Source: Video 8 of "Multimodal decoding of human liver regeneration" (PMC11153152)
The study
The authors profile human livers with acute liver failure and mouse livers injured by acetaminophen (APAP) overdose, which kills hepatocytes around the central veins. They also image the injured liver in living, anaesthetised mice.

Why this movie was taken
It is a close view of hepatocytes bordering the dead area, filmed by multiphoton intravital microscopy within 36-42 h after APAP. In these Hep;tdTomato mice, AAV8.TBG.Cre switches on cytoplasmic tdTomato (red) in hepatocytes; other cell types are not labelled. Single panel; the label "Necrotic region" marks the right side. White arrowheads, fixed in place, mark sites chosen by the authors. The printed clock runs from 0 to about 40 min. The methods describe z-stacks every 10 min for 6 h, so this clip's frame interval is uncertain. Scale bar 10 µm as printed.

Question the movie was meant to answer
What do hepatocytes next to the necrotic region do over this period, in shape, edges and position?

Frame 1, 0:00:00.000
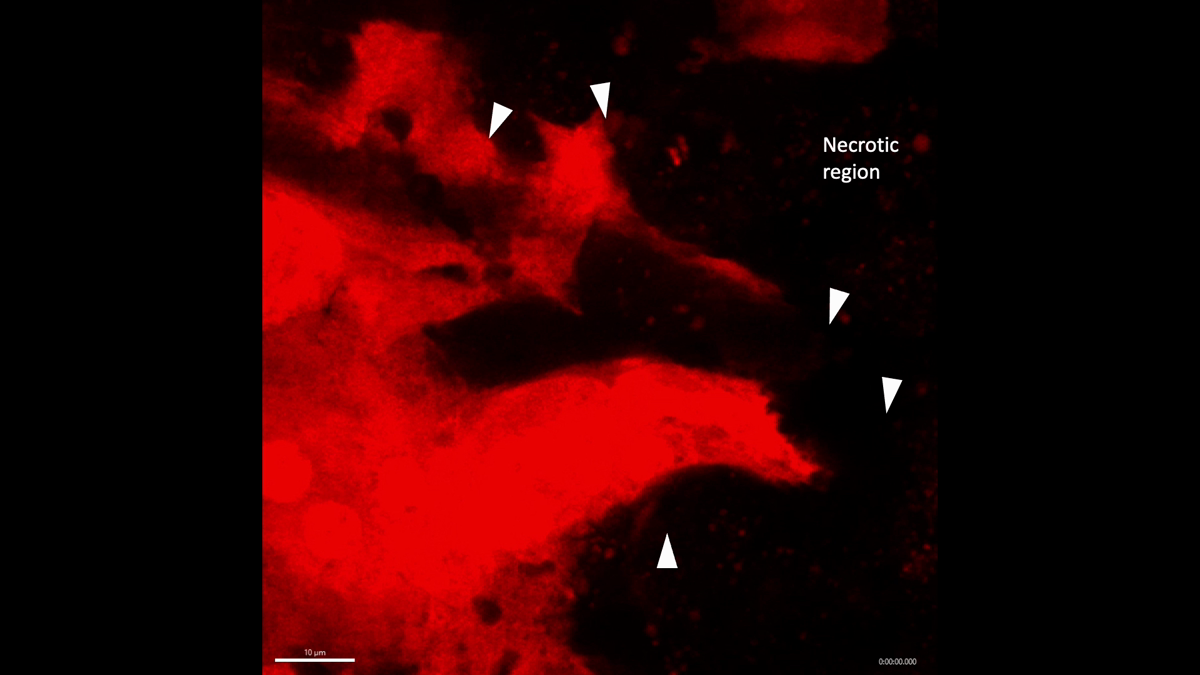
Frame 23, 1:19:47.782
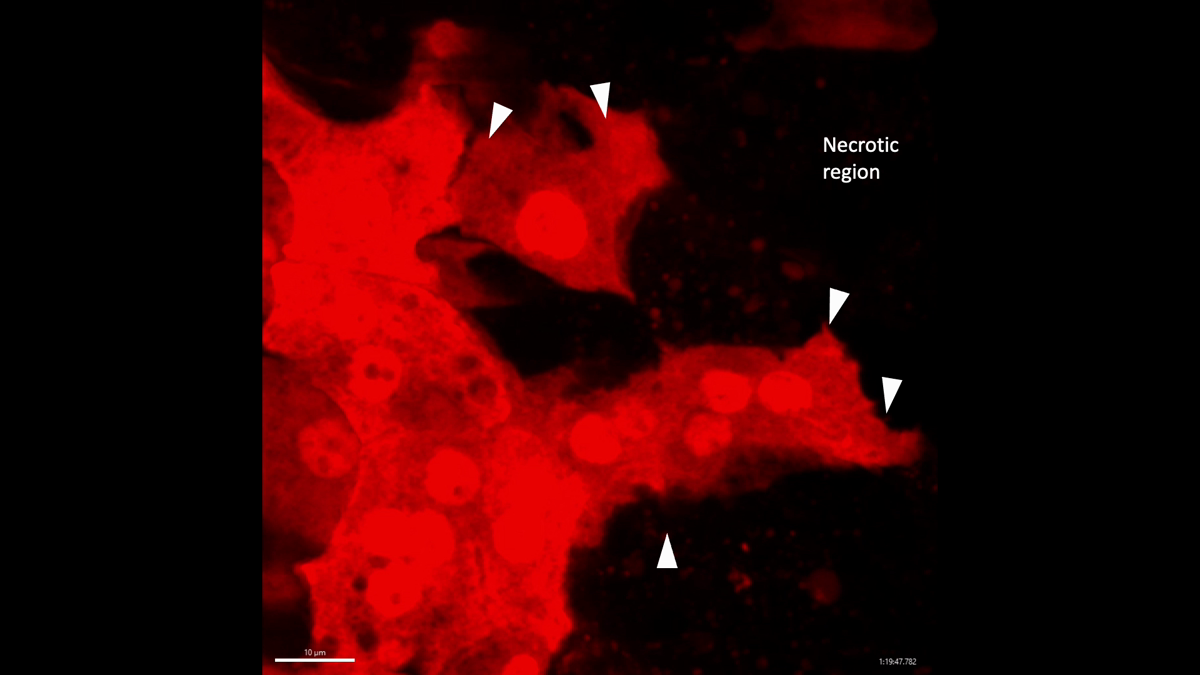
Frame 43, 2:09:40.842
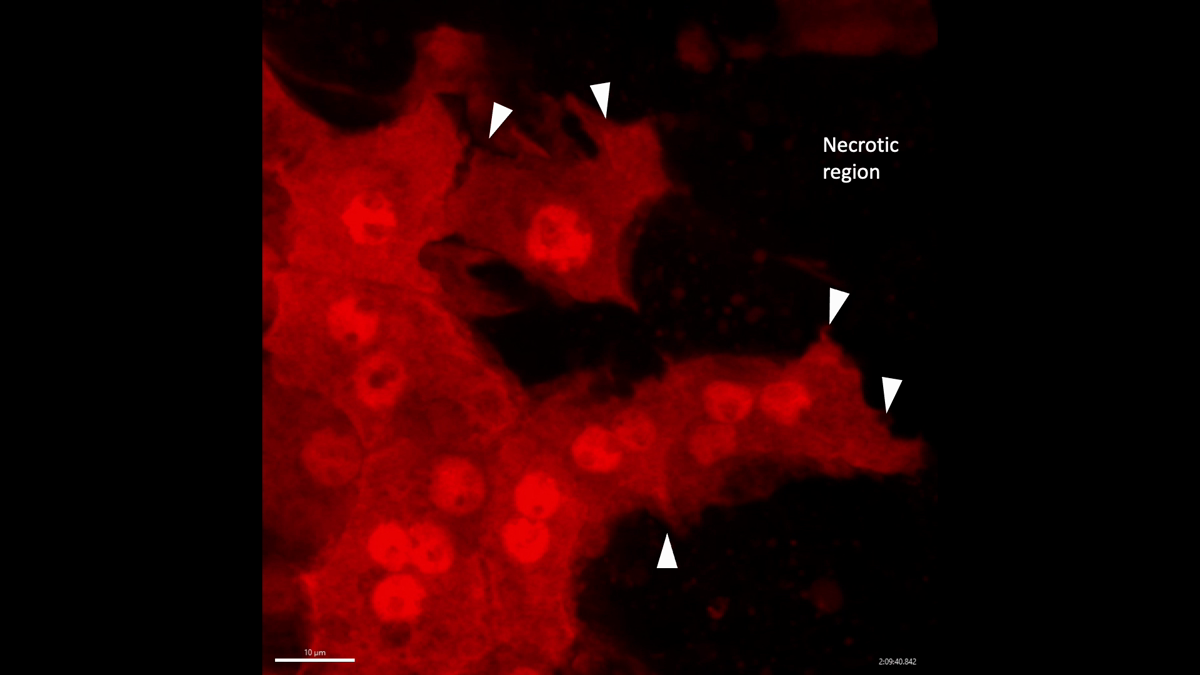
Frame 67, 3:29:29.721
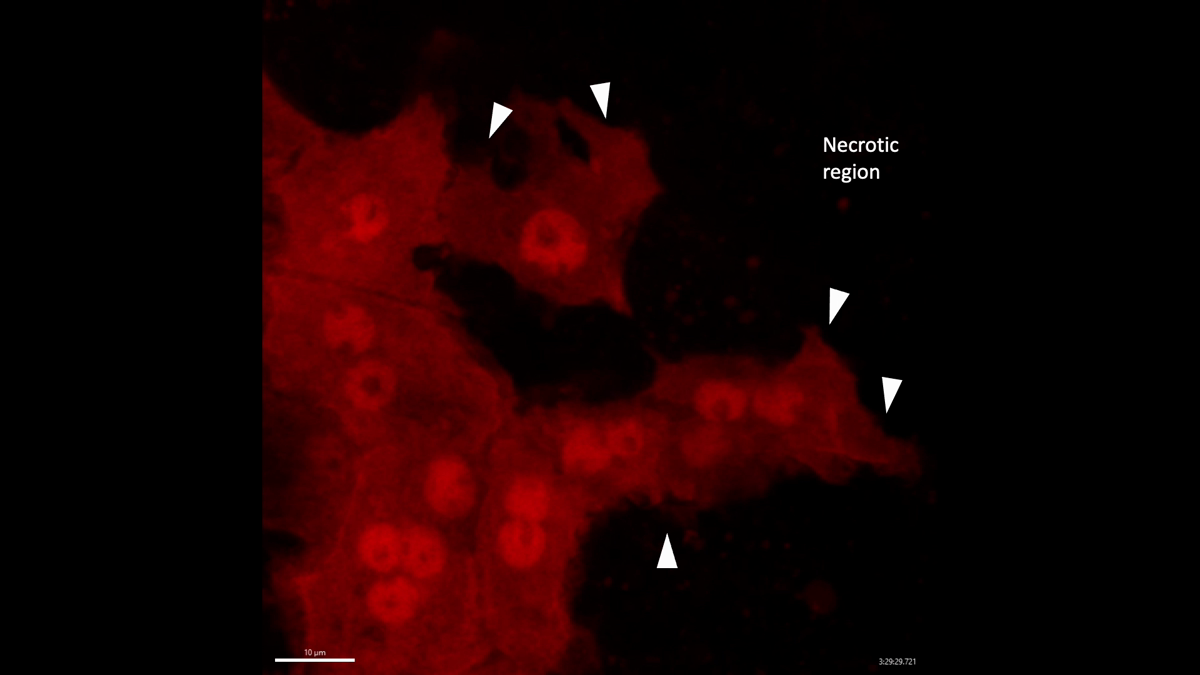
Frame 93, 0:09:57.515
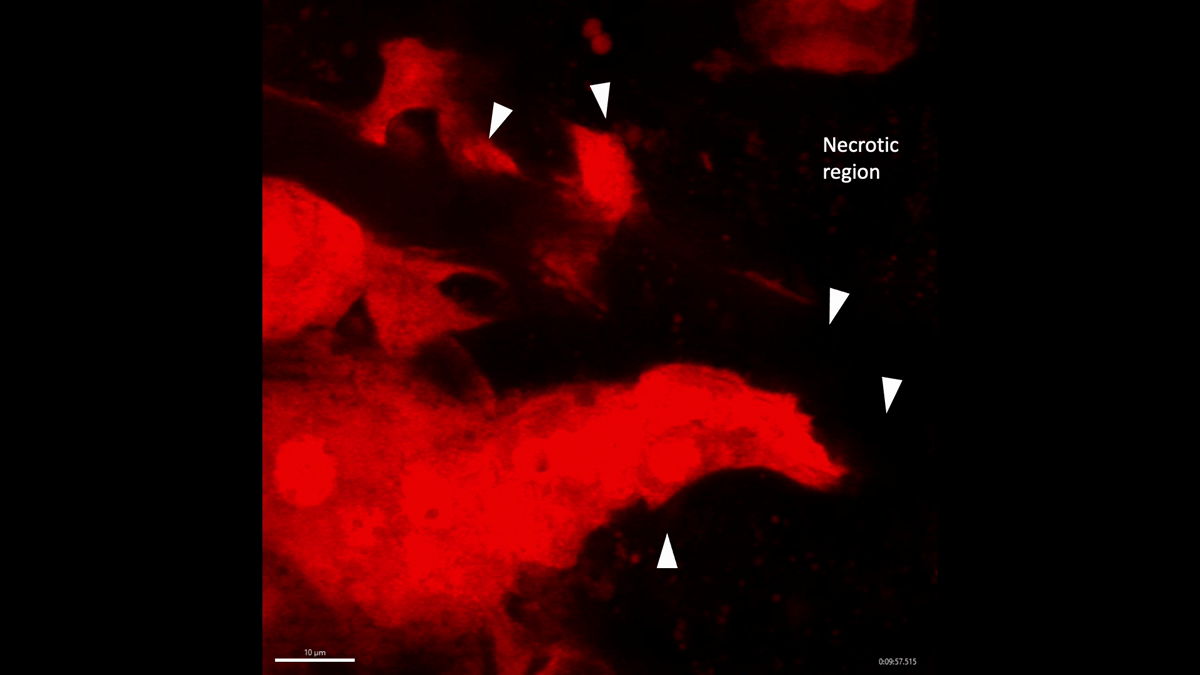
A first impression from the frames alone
An isolated border hepatocyte loses its whole tdTomato signal within one 10-min interval while the near border stays intact. The cell keeps a sharp outline and is still visible at 2:59. It is at background by 3:19 and does not return by 4:39, and every replay shows the same. Front cells and necrotic debris stay visible across the same step. A soluble reporter escaping through a ruptured plasma membrane would give this all-at-once loss. If so, hepatocytes are still dying 36-42 h after APAP beside cells that are remodelling their edges. The lost cell appears isolated while the survivors are joined to neighbours, so contact may protect; that is a guess. The single plane leaves local tilt or the cell leaving focus as the main alternative.

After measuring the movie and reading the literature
A wound-edge liver cell goes dark suddenly
Between two images taken ten minutes apart, the visible part of one liver cell at the far rim of a dead area loses all its red label while everything measured around it stays unchanged; the cell may have burst, but it lies at the edge of the picture and could instead have pulled out of view.

What cannot be tested comes first: there is no death dye, no z-stack, and the rest of the cell lies outside the picture. So the loss of signal is seen; its cause is not.

Thirty-six hours after acetaminophen the mouse liver is closing its wound, and this movie was made to show hepatocytes ruffling and advancing. The first reader noticed one that vanished. That is real. The file repeats 29 images about ten minutes apart. At 3:09 the visible patch has a sharp edge (mean 23.1); at 3:19 it is at background (1.5), and it remains there to 4:39. In the same step the sheet (103.3 to 103.5), front cell (112.0 to 110.2) and upper debris (11.0 to 11.0) hold, and no region shifts by more than 0.3 pixel. Bleaching and whole-field movement are excluded. A jump at 1:10 strikes four places in this movie; the 3:19 event strikes one.

Rupture, with soluble tdTomato escaping, is my leading account at about 50%. The authors present Videos 4 and 5, with the same label, as necrosis from 24 h. The edge had been nearly still from 1:20. For over an hour a red body, about as bright as the cell, sat by its left tip; at 3:10 it was gone and the cell's patch had grown by about its area. That may be a bleb, an arm or a phagocyte.

Several results speak against it. Only about 8 µm of the cell is in view, so a quick retraction would look the same. The 1:10 jump moved this edge by 18 pixels, so it responds to depth. No cloud of reporter and no clear ghost appeared. The cell cannot be called isolated, and the suggestion that contact protects is unsupported.

Repetition is thin: 1 of 5 opened movies. In Video 11 a patch at the top edge drops from 61.2 to 0.2 at 2:40, but the rows measured are almost black afterwards, so a blanked border or retraction is possible. Both large late events touch a field edge; none is inside a field. Videos 9 and 10 show none; Videos 4 and 6 were only viewed. Videos 8-11 share a clock, so they are probably one session.

In what I read, the paper mentions only migration and ruffling at this stage and plots a shrinking necrotic area. Earlier loss of hepatocyte membrane integrity after acetaminophen is known in vivo (PMC6115735). If rupture is right, this is one late case of a known kind. The original wider stack would settle it.

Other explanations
1. The slice of cell retracted or detached out of the field, about 28%. For: only about 8 µm was in view; 8 µm in 10 min is 0.8 µm/min, about twice the mean border speed read by eye from Fig. 3f (about 0.38 µm/min); both events sit at a field edge. Against: the edge barely moved from 1:20 to 3:10. A dying, rounding cell would also do this.
2. The cell left the focal plane by local tilt or sinking, about 15%. For: a single plane is shown; the 1:10 jump moved this very edge by 18 px, so it is depth-sensitive; Imaris was used for xyz drift correction. Against: debris about 5-10 µm away and the other measured cells are unchanged, and only one site is lost. Depth movement of this cell alone is not excluded.
3. Removal by a phagocyte, about 3%: the red body nearby is the only hint; immune cells are unlabelled.
4. Bleaching or detector change, about 1%: other regions hold at the step.
5. Splice, compression or blanked border, about 3%: no field shift, and dim texture stays in the strip. For Video 11 this rival is not excluded.

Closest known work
PMC11153152 (source, opened): same reporter and model; real-time necrosis from 24 h in Videos 4-5. Differs: a single rim cell lost during wound closure at 36-42 h is not described in what I read.
PMC6115735 (opened), the nearest outside paper: intravital confocal imaging after APAP; Sytox Green enters centrilobular hepatocytes, showing loss of membrane integrity, with necrosis at 6, 12 and 24 h. Same: membrane failure of hepatocytes in the living mouse liver. Differs: earlier times, images at fixed times, no tracked single cell, no wound closure.
PMC6341448 (abstract in search only): typical APAP hepatocyte death is necrotic. PMC11679561 (abstract only): propidium iodide marks dead cells in liver sections.
What is left as new, if rupture is right: one sudden loss at a closing rim at 36-42 h. Five searches found no such description; that is a limited search.

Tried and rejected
Whole-frame drift or focus jump: rejected, shift 0.3 px or less and steady intensities. Bleaching: rejected. A hidden 20-min gap (first loop skips 3:09): resolved, the cell is present at frame 849. Residual ghost: footprint 1.7 against 1.1, pre/post correlation 0.33, too weak to use. Released reporter cloud: none seen. Rest of the cell in Videos 9-11: I saw no field overlapping this one by eye. Not pursued: 15 µm² losses at 2:10 in Videos 9 and 11, smaller losses of 3.5-9 µm² in several movies, and a dip in the upper-left cell region (38.1 to 14.8) at 3:29, one image after the event. No count of all rim cells at risk was made. One script failed at the scale-bar step and was rerun.

